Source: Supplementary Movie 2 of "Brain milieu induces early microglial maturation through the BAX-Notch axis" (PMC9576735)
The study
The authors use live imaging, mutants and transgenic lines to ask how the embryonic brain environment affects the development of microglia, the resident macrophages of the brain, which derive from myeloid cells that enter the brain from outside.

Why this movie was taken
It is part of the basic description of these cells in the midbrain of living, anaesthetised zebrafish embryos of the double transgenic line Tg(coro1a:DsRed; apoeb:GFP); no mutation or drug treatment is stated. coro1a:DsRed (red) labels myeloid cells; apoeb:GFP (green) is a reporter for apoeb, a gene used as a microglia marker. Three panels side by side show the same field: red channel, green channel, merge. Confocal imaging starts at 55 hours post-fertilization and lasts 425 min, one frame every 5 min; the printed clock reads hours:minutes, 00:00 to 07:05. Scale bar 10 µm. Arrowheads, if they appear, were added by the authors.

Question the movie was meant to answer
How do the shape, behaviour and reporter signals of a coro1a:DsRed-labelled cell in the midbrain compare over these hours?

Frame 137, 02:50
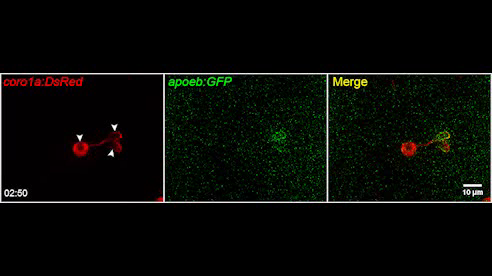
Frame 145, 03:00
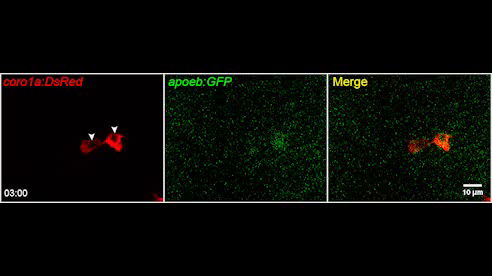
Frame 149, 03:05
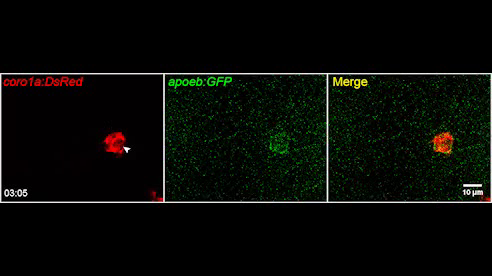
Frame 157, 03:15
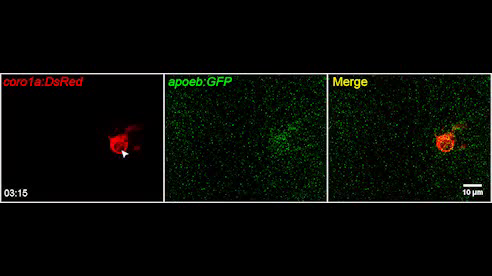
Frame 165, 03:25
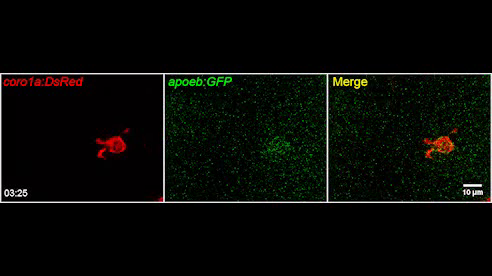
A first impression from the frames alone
The body relocates along a thin phagocytic arm to its anchored, cup-bearing tip. Seen: at 02:50 a round body is joined by a thin stalk of about 20 µm to a forked tip curving round two DsRed-poor spaces. By 03:00 the tip is the brighter lobe and the old body a dim one, linked by a short bridge. By 03:05 a single rounded body sits at the tip, which barely moved. Forty minutes earlier the cell did the reverse: its arm shortened and DsRed-poor compartments appeared in the body (02:10-02:20). Established: other zebrafish microglia carry phagosomes along branches back to the body. Inference: the cell may have two ways to handle targets, retrieving the cargo or moving itself to it. Tip adhesion, number of targets, or entry of the centrosome or nucleus into the arm might decide which. This would link engulfment to where a precursor settles.

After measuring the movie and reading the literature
Young microglia moves its body to its arm tip
In one zebrafish embryo movie, one young brain immune cell reached out a thin arm whose tip curled round two dark, probably swallowed, objects, and within 15 minutes all its visible mass was at that tip, a reach-then-follow move already described for zebrafish microglia.

What could not be tested comes first: no z-stack, nucleus, centrosome or dying-cell marker is available, and everything below is one cell in one movie. The one test that could be run, whether the body also follows an arm without a cup, came out against a cup-specific mechanism.

The event itself is real. At 02:45 the cell is compact with a faint process. Five minutes later a ring-shaped body is joined by a thin stalk to a forked tip about 19 µm away, curved round two dark compartments. The tip stays within 2 µm while the old body shrinks and approaches: separation 18.9, 16.9, 15.3 µm, then one round cell at the tip position. Red signal leaves the old side (29.7k, 25.9k, 16.0k, 0) as the tip side gains (15.7k to 61.6k). In the earlier episode the arm shortened from 23 to 11 µm between 02:05 and 02:20 and the authors' arrowheads move from arm to body.

The simplest reading is one pre-microglia that reached, engulfed and followed its arm. About 1.3 µm/min is ordinary for these cells; the paper gives 1.47.

The proposed choice between retrieving cargo and moving to it is not supported. Between 00:10 and 00:20 the same cell moved about 21 µm to near its former arm tip with no visible cup. The old body also carried a marked compartment at 02:50. There is one example of each mode. Settling is also weak evidence: the body was already nearly stationary from 01:25.

Other measurements limit the one-cell reading. Total red rose 1.7-fold, and at 02:50 GFP per DsRed was 0.60 in the tip against 0.08 in the body. No clear GFP was at that spot before the arm arrived. GFP was, however, detectable in the cell at 01:05-01:20 and then fell, so it did not start in the tip. Depth differences may contribute; a second, GFP-positive cell arriving from another depth cannot be excluded (about 15%).

Three other movies were opened and none could be scored.

The source marks phagocytosis in these frames but, in what I read, does not describe the relocation. The literature does: zebrafish spinal microglia extend phagocytic protrusions, 'therefore shifting the whole microglia body toward the lesion site' (PMC4553390); tectal microglia retrieve phagosomes along branches or, without microtubules, migrate to targets (PMC9674339). What is left is one uninjured embryonic example.

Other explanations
1. Two cells: an apoeb-GFP+ cell enters the plane at the tip and meets or absorbs a GFP-low cell. For: the GFP split and the unconserved red and GFP. Against: nothing visible at the tip at 02:45; continuous stalk; GFP/DsRed was already higher in the arm than in the body at 02:05-02:10 (0.27 v 0.14, 0.19 v 0.11). About 15%.
2. Depth change of one cell: body deep, tip shallow, so signal rises as the mass moves up. For: red and green rise together here and also at 01:05-01:20. Against: it must dim GFP far more than DsRed. It would not abolish the relocation and probably contributes. As sole explanation, about 5%.
3. Ordinary random migration with the cup incidental. For: the cup-free relocation at 00:10-00:20 and the ordinary speed. About 10%; one event of each kind cannot separate it from the best explanation.
4. GFP acquired from engulfed GFP+ debris rather than expressed. It bears on (d) only. No clear GFP was seen at the tip site beforehand, but a target outside the imaged depth is possible.

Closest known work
Nearest, PMC4553390 (opened): zebrafish spinal microglia extend phagocytic protrusions toward an ablated neuron, 'therefore shifting the whole microglia body toward the lesion site', and form bulbous protrusions tipped with cups. Same: reach then follow, rounding up afterwards. Left as new: only one example in an uninjured 55 hpf midbrain pre-microglia.
PMC9674339 (opened): 3 dpf tectal microglia form phagosomes at tips of branches averaging 20 um and carry them back to the body; after microtubule loss they migrate to targets instead. Same: both ways of handling a target. Differs: here both appear, once each, in one unperturbed cell.
PMC6855094 (opened): a process draws a diseased neuron to the body, the retrieval mode.
PMC9576735 (opened): the source.
PMC4073275, PMC9386030, PMC8651297, PMC8732885: seen only as search results, not opened.

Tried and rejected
The first segmentation locked on to the printed label and was discarded; a check repeats it with the label excluded, so extensions reaching under the label are cut short. Looking for matched events in Movies 1, 3 and 7 was abandoned because resolution and cell density prevent single-cell identification. A search for pre-existing GFP at the tip site, as a sign of a second cell or a GFP+ target, found none clear; the same measurement detects the tip GFP from 02:50 on. DsRed bleed-through as the source of tip GFP was rejected: the dimmer red lobe has the stronger GFP. GFP first appearing in the tip was rejected by checks. Searches for saltatory microglial migration and for soma translocation gave no closer paper than those listed.

